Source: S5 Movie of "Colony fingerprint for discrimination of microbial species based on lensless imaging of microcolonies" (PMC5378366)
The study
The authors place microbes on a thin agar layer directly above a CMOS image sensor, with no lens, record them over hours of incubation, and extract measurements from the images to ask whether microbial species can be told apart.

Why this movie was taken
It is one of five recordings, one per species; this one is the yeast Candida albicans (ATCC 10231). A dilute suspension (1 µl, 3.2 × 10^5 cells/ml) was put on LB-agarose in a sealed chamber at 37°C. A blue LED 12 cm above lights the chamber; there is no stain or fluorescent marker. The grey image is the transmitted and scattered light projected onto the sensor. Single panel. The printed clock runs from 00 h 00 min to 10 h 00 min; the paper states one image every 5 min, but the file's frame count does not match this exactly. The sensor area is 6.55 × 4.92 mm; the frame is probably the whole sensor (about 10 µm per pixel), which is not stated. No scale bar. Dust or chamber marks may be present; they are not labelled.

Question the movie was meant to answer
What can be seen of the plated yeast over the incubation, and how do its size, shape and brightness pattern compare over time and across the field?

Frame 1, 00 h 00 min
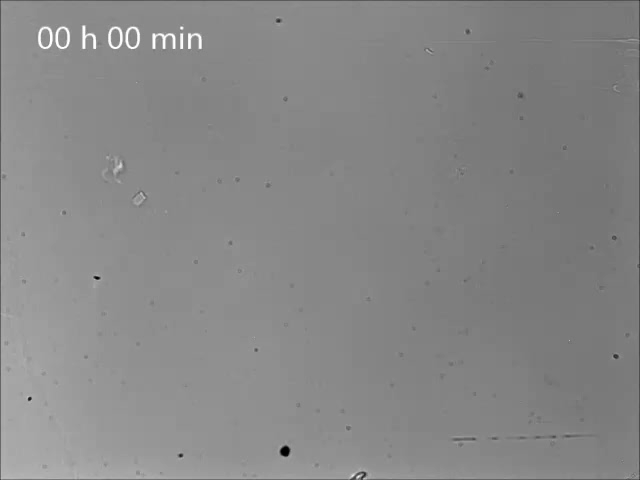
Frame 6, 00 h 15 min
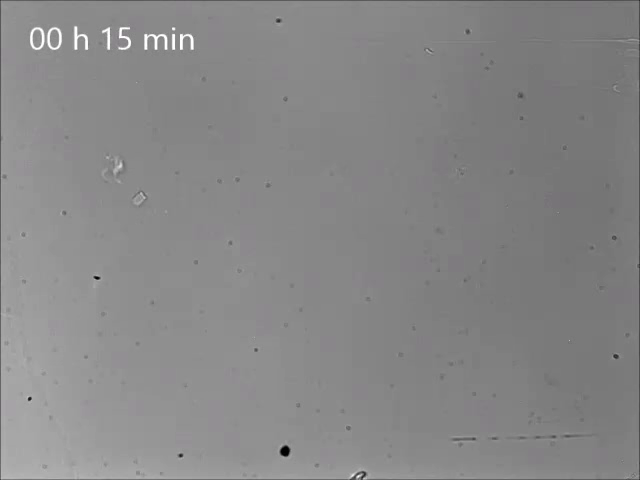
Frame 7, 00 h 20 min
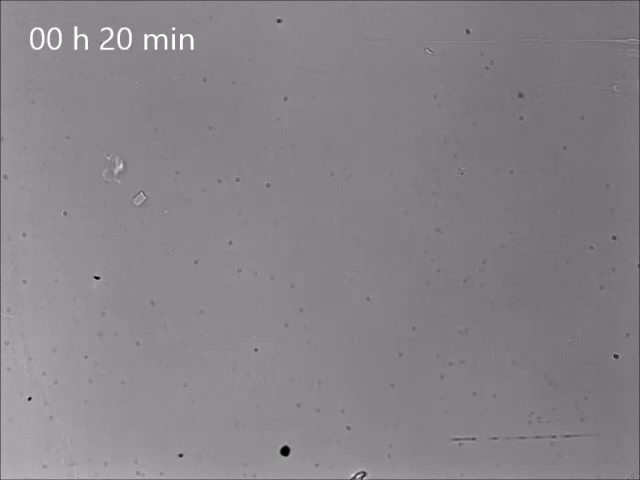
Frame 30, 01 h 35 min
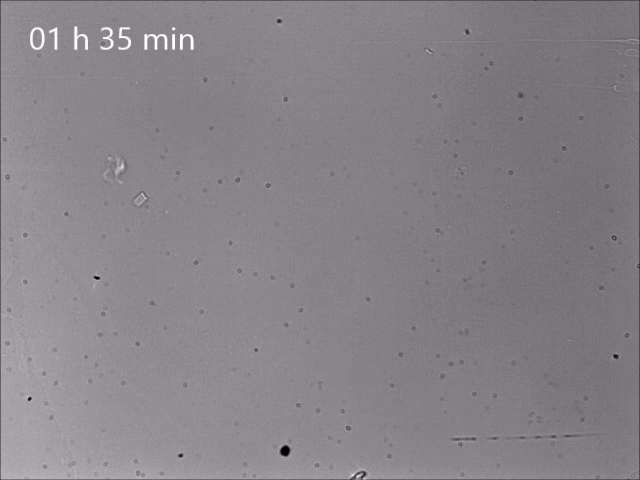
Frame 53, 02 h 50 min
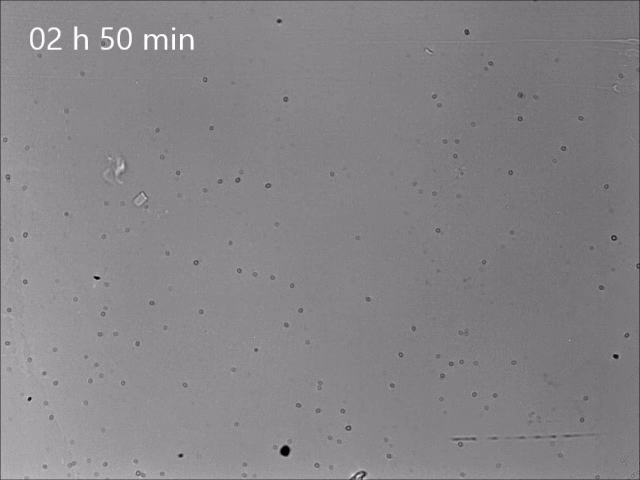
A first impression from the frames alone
Founder shadow strength at the start predicts final colony size. Seen and measured in the earlier notes: founders darker at the start tended to become the largest colonies (rank correlation about 0.7 among 67 isolated founders). The exceptions, dark specks that never grow, are listed separately. Inference: clumped founders, cells already budding, or larger cells could carry a lasting head start. If the rank stays fixed with parallel log growth, the inequality is a start effect; if curves diverge, division rates differ. Depth in the gel could affect both the first and last shadow without any biology.

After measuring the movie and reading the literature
Darker yeast founders stay ahead for ten hours
Among yeast specks that grew in this one recording, those casting a darker shadow just after plating became the bigger colonies ten hours later, while all grew at about the same pace, probably because they began as budded cells or small clumps rather than lone cells.

What cannot be tested comes first: nobody counted the cells in these founders, there is one Candida movie, and bacterial founders are invisible at the start. The cause is therefore inferred.

The movie shows Candida specks, each a blurred lensless shadow, swelling into round colonies over ten hours. Among isolated founders that grew, darker ones became larger. Integrated shadow at 0.5-1.1 h ranks final area with rho 0.80 (n=65); a matched template gives 0.88 (n=63). Fifteen of the 20 darkest ended in the top size third, and 16 of the 20 lightest in the bottom third. Shuffling never exceeded 0.40. Darkness does not tell whether a speck will grow: of the 29 darkest, 14 grew and 14 never changed.

The curves separate head start from speed. On a log scale they are nearly parallel, doubling about every 96 minutes. Rate is unrelated to final size (rho -0.01; 0.08), and log spread stays near 0.46 from three to seven hours. A typical difference is two thirds of a doubling. Early and late rates of one colony do not agree, so small differences in speed cannot be measured.

Optics could also give parallel curves, if some founders simply cast stronger shadows. Then shadow at a fixed colony radius should rise one for one with starting shadow; the slopes are 0.06-0.13, and the test detects simulated gain. Darker founders also reach a given radius earlier (rho -0.85). Position and spacing do not explain the link (partial rho 0.82), and the cells lie in one plane.

Some results fit less well. Lead time is 1.6-1.7 h per log unit rather than the 2.3 h of a pure head start, and later shadow follows starting shadow with slope 0.8-0.9, not 1. Noise in the start reading or slight convergence would do this. A small gain effect remains possible.

The source paper supplies a key image, though not of these founders: straight after plating, a faint shadow is one budded cell and a dark one a clump of about eight (S6 Fig). The text reports single and aggregated cells. S5 Fig plots areas bunched at time zero, hiding the differences. No link from founder to outcome was found.

The best reading is ordinary: founders hold different amounts of living material, and similar growth preserves the ratio. ODELAY already separates initial size, lag and rate in yeast microcolonies, and progenitor size is a known source of colony variation. Only the measured case is new.

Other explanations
Optical gain (depth, gel, local light) as main cause: 5%. It predicts parallel curves too, but predicts slope 1 in the gain test and no earlier arrival at a given radius; slopes are 0.06-0.13 and arrival is earlier (rho -0.85). Cells sit in one plane between set agar and cover glass, 1,490 µm above the sensor. For it: a small nonzero slope, and position explains 15-17% of rank variance. Radius is itself blurred by diffraction.
Shorter lag or earlier budding as main cause: 8%. Frames 3-6 already give rho 0.76-0.82 and frames 2-6 0.81, and there is no sign of later divergence (slopes below 1). Single divisions cannot be seen, so a small share is possible.
Faster division in dark founders: 1%. Rate and start are not clearly linked.
Neighbour competition or position: <1%. Neighbour distance vs area rho 0.19.
Segmentation or compression artefact: <1%. Permutations and blanks do not produce it.

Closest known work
Nearest: PMC5217116 ODELAY (opened, passages). Same: yeast microcolonies on agar seeded by one to a few cells, log area split into initial size, lag and rate. Different: S. cerevisiae, microscope; no start-to-final rank in the passages read.
PMC5378366 (opened): source; founders single or aggregated, individual area curves.
PMC10793411 (opened, passages): noise in progenitor size raises variability among bacterial colonies; same principle.
PMC7876269 (opened, passages): sorts yeast for uniform size and morphology before scoring microcolony growth.
PMC7528005 ColTapp (opened, passages): small S. aureus colonies from lag, slow growth or crowding.
PMC3153487 (opened, passages): clumps do better in low sucrose; different mechanism.
PMC10117806 and PMC3348152 (abstract openings only): inoculum size and lag; heterogeneous yeast growth.
Left as new: only the measured case, that an unresolved lensless shadow in the first hour ranks C. albicans colonies at 10 h.

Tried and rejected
A check returned nothing; rerun as a check. Discrete founder classes: BIC favours one component at 3.3 h and later; three components slightly preferred at the noisy start (168.1 vs 171.8), not trusted. Individual growth-rate differences: early and late rates do not agree. Speck fate: the a check count (576 static) caught compression texture, and the a check count misread growers whose centres turn bright; both replaced by a check. Two merged pairs (areas 194, 156) removed in a check. The largest rank outlier (integrated 0.84, area 154) is plainly dark in the image, so its integrated value is a measurement error. Shadow at the centre-change time: rho 0.09 with start but SD 0.44, too noisy to use.

